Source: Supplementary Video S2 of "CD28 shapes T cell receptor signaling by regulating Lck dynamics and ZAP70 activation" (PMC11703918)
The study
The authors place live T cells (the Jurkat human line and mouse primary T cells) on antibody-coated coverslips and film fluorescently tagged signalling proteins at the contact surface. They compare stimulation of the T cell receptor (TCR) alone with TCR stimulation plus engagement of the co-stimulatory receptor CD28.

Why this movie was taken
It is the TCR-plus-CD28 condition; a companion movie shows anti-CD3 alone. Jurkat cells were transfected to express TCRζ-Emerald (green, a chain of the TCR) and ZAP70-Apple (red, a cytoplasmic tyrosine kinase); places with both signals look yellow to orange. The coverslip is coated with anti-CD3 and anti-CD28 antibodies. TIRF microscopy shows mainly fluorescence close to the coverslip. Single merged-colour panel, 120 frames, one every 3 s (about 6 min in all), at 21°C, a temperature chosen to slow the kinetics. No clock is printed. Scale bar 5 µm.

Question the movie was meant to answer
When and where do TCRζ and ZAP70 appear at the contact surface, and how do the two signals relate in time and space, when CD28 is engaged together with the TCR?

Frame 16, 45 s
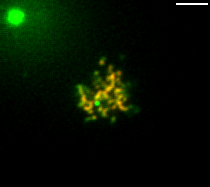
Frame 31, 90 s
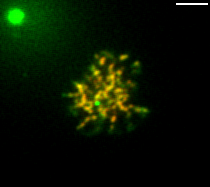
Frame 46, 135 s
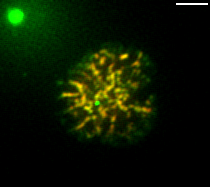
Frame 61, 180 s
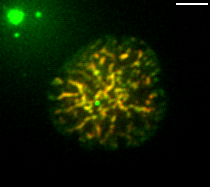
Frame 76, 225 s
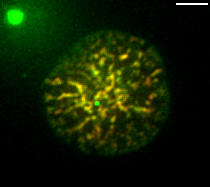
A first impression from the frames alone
Short receptor-to-kinase lag followed by long ZAP70 retention with CD28 engaged. Seen: sites begin TCRζ-dominated, become ZAP70-rich mostly 10-30 s later, then keep both proteins with little loss through 357 s. My earlier notes give a longer lag and partial ZAP70 loss from old strands in the companion anti-CD3-alone cell. Established: ZAP70 docks on doubly phosphorylated ITAMs, and CD28 can recruit Lck. Inference: extra Lck activity could both speed docking and sustain ITAM phosphorylation. This rests on one cell per condition, with expression and bleaching uncontrolled.

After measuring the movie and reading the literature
ZAP70 stays longer in one CD28-engaged cell
In one T cell touching anti-CD3 and anti-CD28, the kinase ZAP70 joined receptor clusters about 20 s after the receptor and lost little brightness over six minutes, whereas in the single anti-CD3-only cell it came later and left the older clusters more; why these two cells differ was not tested.

First, what is missing: there is one cell per condition, no bleaching or expression control, and no perturbation. Cause and mechanism are untested in these movies.

When a T cell receptor is engaged, Lck phosphorylates its ITAM tails and ZAP70 docks there (established). The first reader saw ZAP70 arrive soon after TCRζ in the CD28-engaged cell and then stay.

Arrival is confirmed. ZAP70 follows TCRζ by a median 21.9 s in the CD28 cell and 37.4 s in the anti-CD3 companion; 76 of 102 against 37 of 180 sites have lags of 10-30 s. The difference belongs to early sites and is nearly gone in those formed after 240 s. This is the paper's own main result, with many cells and anti-CD43 and CD28-knockout controls.

Staying is confirmed in part. Among sites formed in the first two minutes, 1 of 67 in the CD28 cell and 65 of 111 in the companion end below 0.8 of their ZAP70 peak, while TCRζ holds at 0.97-0.98. With an equal 120 s of follow-up after the plateau, ZAP70 is 0.98 against 0.89. But once local background is removed and TCRζ is used as reference, the CD28 cell also falls, to 0.81, against 0.76 in the companion with overlapping intervals; the gap is clear only in unsaturated sites (0.80 against 0.67) or at 150 s (0.81 against 0.67). Later-formed sites do not show the expected difference. 'Slower loss at early sites' is the most these data allow.

The paper opens no measurement of retention in any of its eleven figures, all of which I viewed. Figure 1 appears to use these two cells and shows the ZAP70-poor centre only without CD28, but both plotted clusters plateau. From c-Cbl timing the authors suggest faster dissociation with CD28. Loss of ZAP70 from central TCR clusters is itself known.

Simple bleaching fits poorly, because younger sites gain ZAP70 in the same frames and published exchange is about 10 s. Competition for a limited pool is a serious rival: the companion binds far more ZAP70 outside the early patch as that patch declines. Ordinary variation between two cells is the likeliest account. Lck enrichment with CD28 supports the reader's mechanism for arrival; for retention it is inference, and bulk TCRζ pY142 is unchanged at 300 s.

Scoring late ZAP70 at early sites in the authors' existing recordings, with a bleaching control, would settle it.

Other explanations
1. Cell-to-cell variation in expression, contact or ageing, about 50%. For: n=1 each; the paper's plotted lags overlap widely. Against: cannot be tested here.
2. Competition for a limited ZAP70 pool, about 20%. For: red outside the early footprint reaches about 1,600-1,700k units in the companion against 582k, while early-footprint red falls 134.8 to 110.3 there and rises to 125.5 in the CD28 cell; decline time follows site age only partly (slope 0.55, selected sites). Against: sites of equal onset change very unequally (5th-95th percentile 0.60-1.08).
3. Bleaching of Apple, about 10%. For: no matched laser settings or bleaching control found in the passages read. Against: younger sites gain red in the same frames, total red rises, published ZAP70 FRAP is about 10 s.
4. Focus, detachment, saturation, about 5%. Against: TCRζ kept at 0.97-0.98; unsaturated sites agree.
5. c-Cbl-driven removal: the paper argues CD28 may speed dissociation, opposite to this pair; not measured here.

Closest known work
PMC11703918 (source, opened): same lag shortening; no retention measurement; suggests shorter complex life with CD28.
PMC4923147 (review, opened, passages) is nearest for retention: TCR clusters moving to the centre lose ZAP70 while TCR stays. Same kind of loss as the companion; differs in moving clusters, and CD28 is discussed for PKCθ, not for holding ZAP70.
PMC6336795 (opened, passages): same laboratory, anti-CD3; recruitment lags and decay of LAT-associated proteins; no ZAP70 decay or CD28 comparison in the passages read.
PMC8892339 (opened, passages): phosphatases speed ZAP70 release; FRAP about 10 s.
PMC3813591 (opened, passages): CD28 raises cluster number and spreading; no ZAP70 retention found.
PMC7870797 (review, opened, passages): c-Cbl and endocytosis; no CD28 retention effect found.
Left as new: only the contrast in late ZAP70 between one CD28 cell and one control cell.

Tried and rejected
Saturation, brightness, bleed-through, repeated frames and outside glow do not explain the raw difference. Local background matters: it turns near-full retention in the CD28 cell into about a 19% fall relative to TCRζ. A pure age clock for loss was not upheld (slope 0.55; unequal fixed-age cohorts). Onset and distance from the centre could not be separated (correlation 0.90 in the companion).

